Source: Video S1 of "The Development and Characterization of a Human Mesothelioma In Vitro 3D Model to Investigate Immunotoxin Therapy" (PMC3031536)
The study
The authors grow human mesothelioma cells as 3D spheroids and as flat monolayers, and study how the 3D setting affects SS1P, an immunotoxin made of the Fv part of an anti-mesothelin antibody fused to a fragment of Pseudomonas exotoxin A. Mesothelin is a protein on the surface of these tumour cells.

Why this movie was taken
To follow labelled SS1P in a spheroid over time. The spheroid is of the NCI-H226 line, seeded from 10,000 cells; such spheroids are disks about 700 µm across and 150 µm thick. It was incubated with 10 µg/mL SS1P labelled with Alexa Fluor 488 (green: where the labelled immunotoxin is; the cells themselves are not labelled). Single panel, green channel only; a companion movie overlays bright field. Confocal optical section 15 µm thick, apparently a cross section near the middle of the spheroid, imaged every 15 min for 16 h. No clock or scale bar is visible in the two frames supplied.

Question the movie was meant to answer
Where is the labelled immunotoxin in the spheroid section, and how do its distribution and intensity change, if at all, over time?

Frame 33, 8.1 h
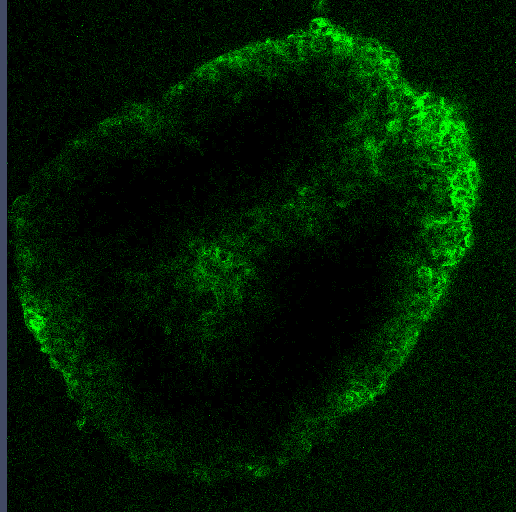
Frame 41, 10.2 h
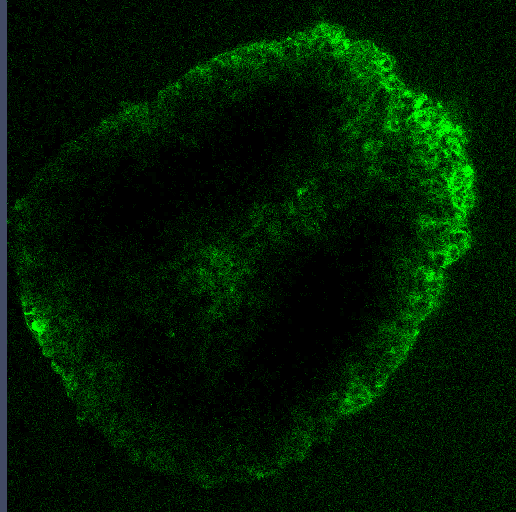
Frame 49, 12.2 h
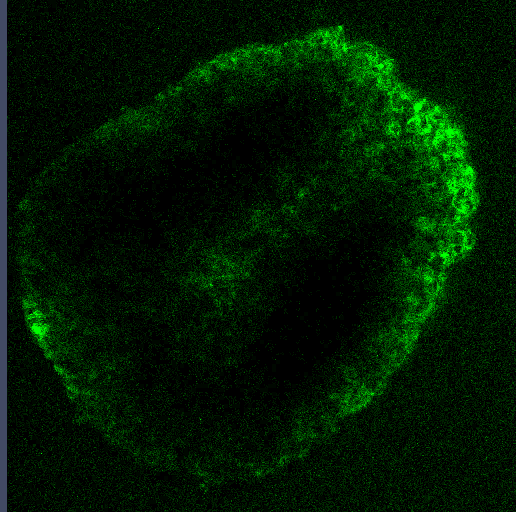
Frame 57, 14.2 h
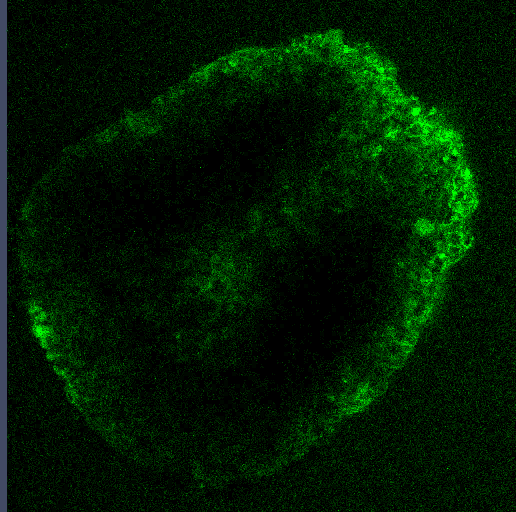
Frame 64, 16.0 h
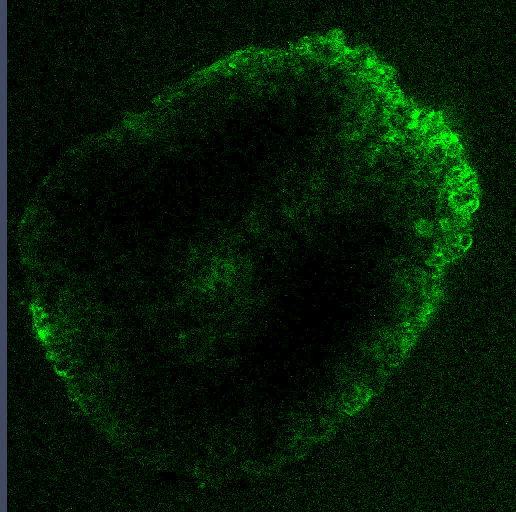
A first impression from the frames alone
One labelled structure may pass from arc to bar to compact body while drifting inward, so a cell may carry SS1P inward. Seen: an inward-pointing arc is present by about 7 h. It thickens into a blurred bar by about 9-12 h and becomes a rounded, filled body by about 13.7 h. The body is still there, dimmer, at 16 h. The notes treat these as separate events, but the position is nearly continuous. By eye it drifts roughly one cell width inward and along the flank, while the adjacent margin does not move inward with it. Inference: this could be a single elongated cell or process that retracts and rounds up, a labelled cell sinking from the rim, or a neighbour engulfing a cell. Any of these would move bound drug inward with a cell rather than by diffusion. Identity across the blurred stage is not certain.

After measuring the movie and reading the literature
Apparent inward carriage is mostly tissue drift
One labelled patch inside the edge of one tumour spheroid changes from arc to bar to bright spot, but most or all of its inward movement is shared with the tissue around it, so the movie does not show a cell carrying the drug inward.

The question was whether one labelled structure near the right-hand rim passes from arc to bar to body while sinking inward, moving the immunotoxin with a cell. The decisive tests, z-stacks and membrane or viability labels, do not exist for this movie, and the companion movie is the same spheroid. This is one object in one spheroid.

The shape sequence is there. A curved edge over a rounded patch appears by about 5.5-7 h, becomes a bar by 8-9 h, and its inner end is a filled body by 13.7 h that dims by 16 h. A crisper hook about 50 px lower coexists with the bar and is not its precursor.

Most of the inward drift is shared. From frame 29 to 63 the patch moved 8.4 px left and 5.8 px down. All nine reference regions moved the same way, and five matched its leftward shift within 1 px, among them bright-field tissue just above, below and outside it and the labelled rim cells. Four lagged by 2.3-3.8 px: deeper bright field, the hook, the upper rim and distant interior. The tissue therefore deforms unevenly, and 4-6 um of own movement cannot be excluded. Against the mean of three bright-field regions the inner edge moved a net 1.4 px, after a reversible 5.6 px excursion; a planted 8 px move was readily detected. A one-cell inward move is not supported. The outline on that row moved only about 3 px, which explains the first impression.

The bar does not visibly contract into the body. At tissue-fixed positions the body brightens from 113 to 151 and returns to 103, while the outer bar stays at 100-110. The sudden shortening in width comes from the threshold. None of seven comparison regions flashes with it, and bright-field correlation stays steady, so a focus jump of the whole section is unlikely. One cell moving through the section and one cell transiently filling with label remain about equally good; both are inference.

The paper reports only bulk penetration and its plateau; Figure 4 shows the spot at 16 h without comment. Inward transport of beads and labelled cells by cell flow in spheroids is established, and poor immunotoxin penetration is known in another spheroid. The finding scores low: real shape changes, largely shared drift, and an unsupported carriage reading.

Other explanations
1. A labelled cell sinks inward, carrying SS1P by about a cell width. For: shape continuity; 2.3-3.8 px residual against 4 of 9 regions; excursion at frame 45. Against: 5 of 9 regions match within 1 px; even the largest residual is under a quarter of the body width. Likelihood 0.05.

2. An elongated cell retracts and rounds up. For: a bar ends as a disc. Against: the tissue-fixed outer bar stays 100-110 as the body brightens; the shortening is a threshold effect. The inner-edge-relative bridge does fall late (110 to 68, frames 59-63), so some separation then is possible. Likelihood 0.12.

3. In-place filling of one cell, perhaps leaky. For: flat profile at frame 57 (162, 165); no neighbour flashes. Against: back to baseline by frame 64; no viability dye. About 0.4 as cause of the flash; compatible with drift.

4. Engulfment. Against: no host outline or two-cell stage resolved. Likelihood 0.03.

5. Two arcs conflated. For: the hook is the crispest arc at 7 h and coexists with the bar. Against: the patch has its own curved edge. About 0.3 as to what the reader saw.

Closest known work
PMC7455028 (opened, passages) is nearest: models the experiments of Dorie et al. in which surface microbeads and labelled tumour cells infiltrate spheroids with cell flow, and notes drugs may exploit such advection. Same idea as the reader's inference; differs because no clear motion relative to tissue is found here. Nothing is left as new about inward carriage.

PMC3031536 (opened, passages): source; bulk penetration only.

PMC5406658 (opened, passages): HER2 immunotoxin penetrates SKBR-3 spheroids poorly and acts mainly on outer layers; 2 h then fixed, no time-lapse.

PMC5505699 and PMC4631112 (not opened, search openings only): entosis and cell cannibalism, relevant only to the engulfment rival.

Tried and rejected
Raw centroid tracking: hops along the bar (x 434.8 at frame 27, 443.1 at frame 29), so not used. Half-maximum width jump: rejected as evidence of retraction. Automated search for local brightenings: 37 clusters, 13 from frame 24, four after frame 33 with this the largest gain; not a clean event count. Bright field at the site: no recognisable cell body. Whole-section focus change as cause of the flash: not supported by neighbours or by bright-field correlation, which lowered my confidence in the section-passage reading. The first version named only references that matched; the four that lag are now reported.

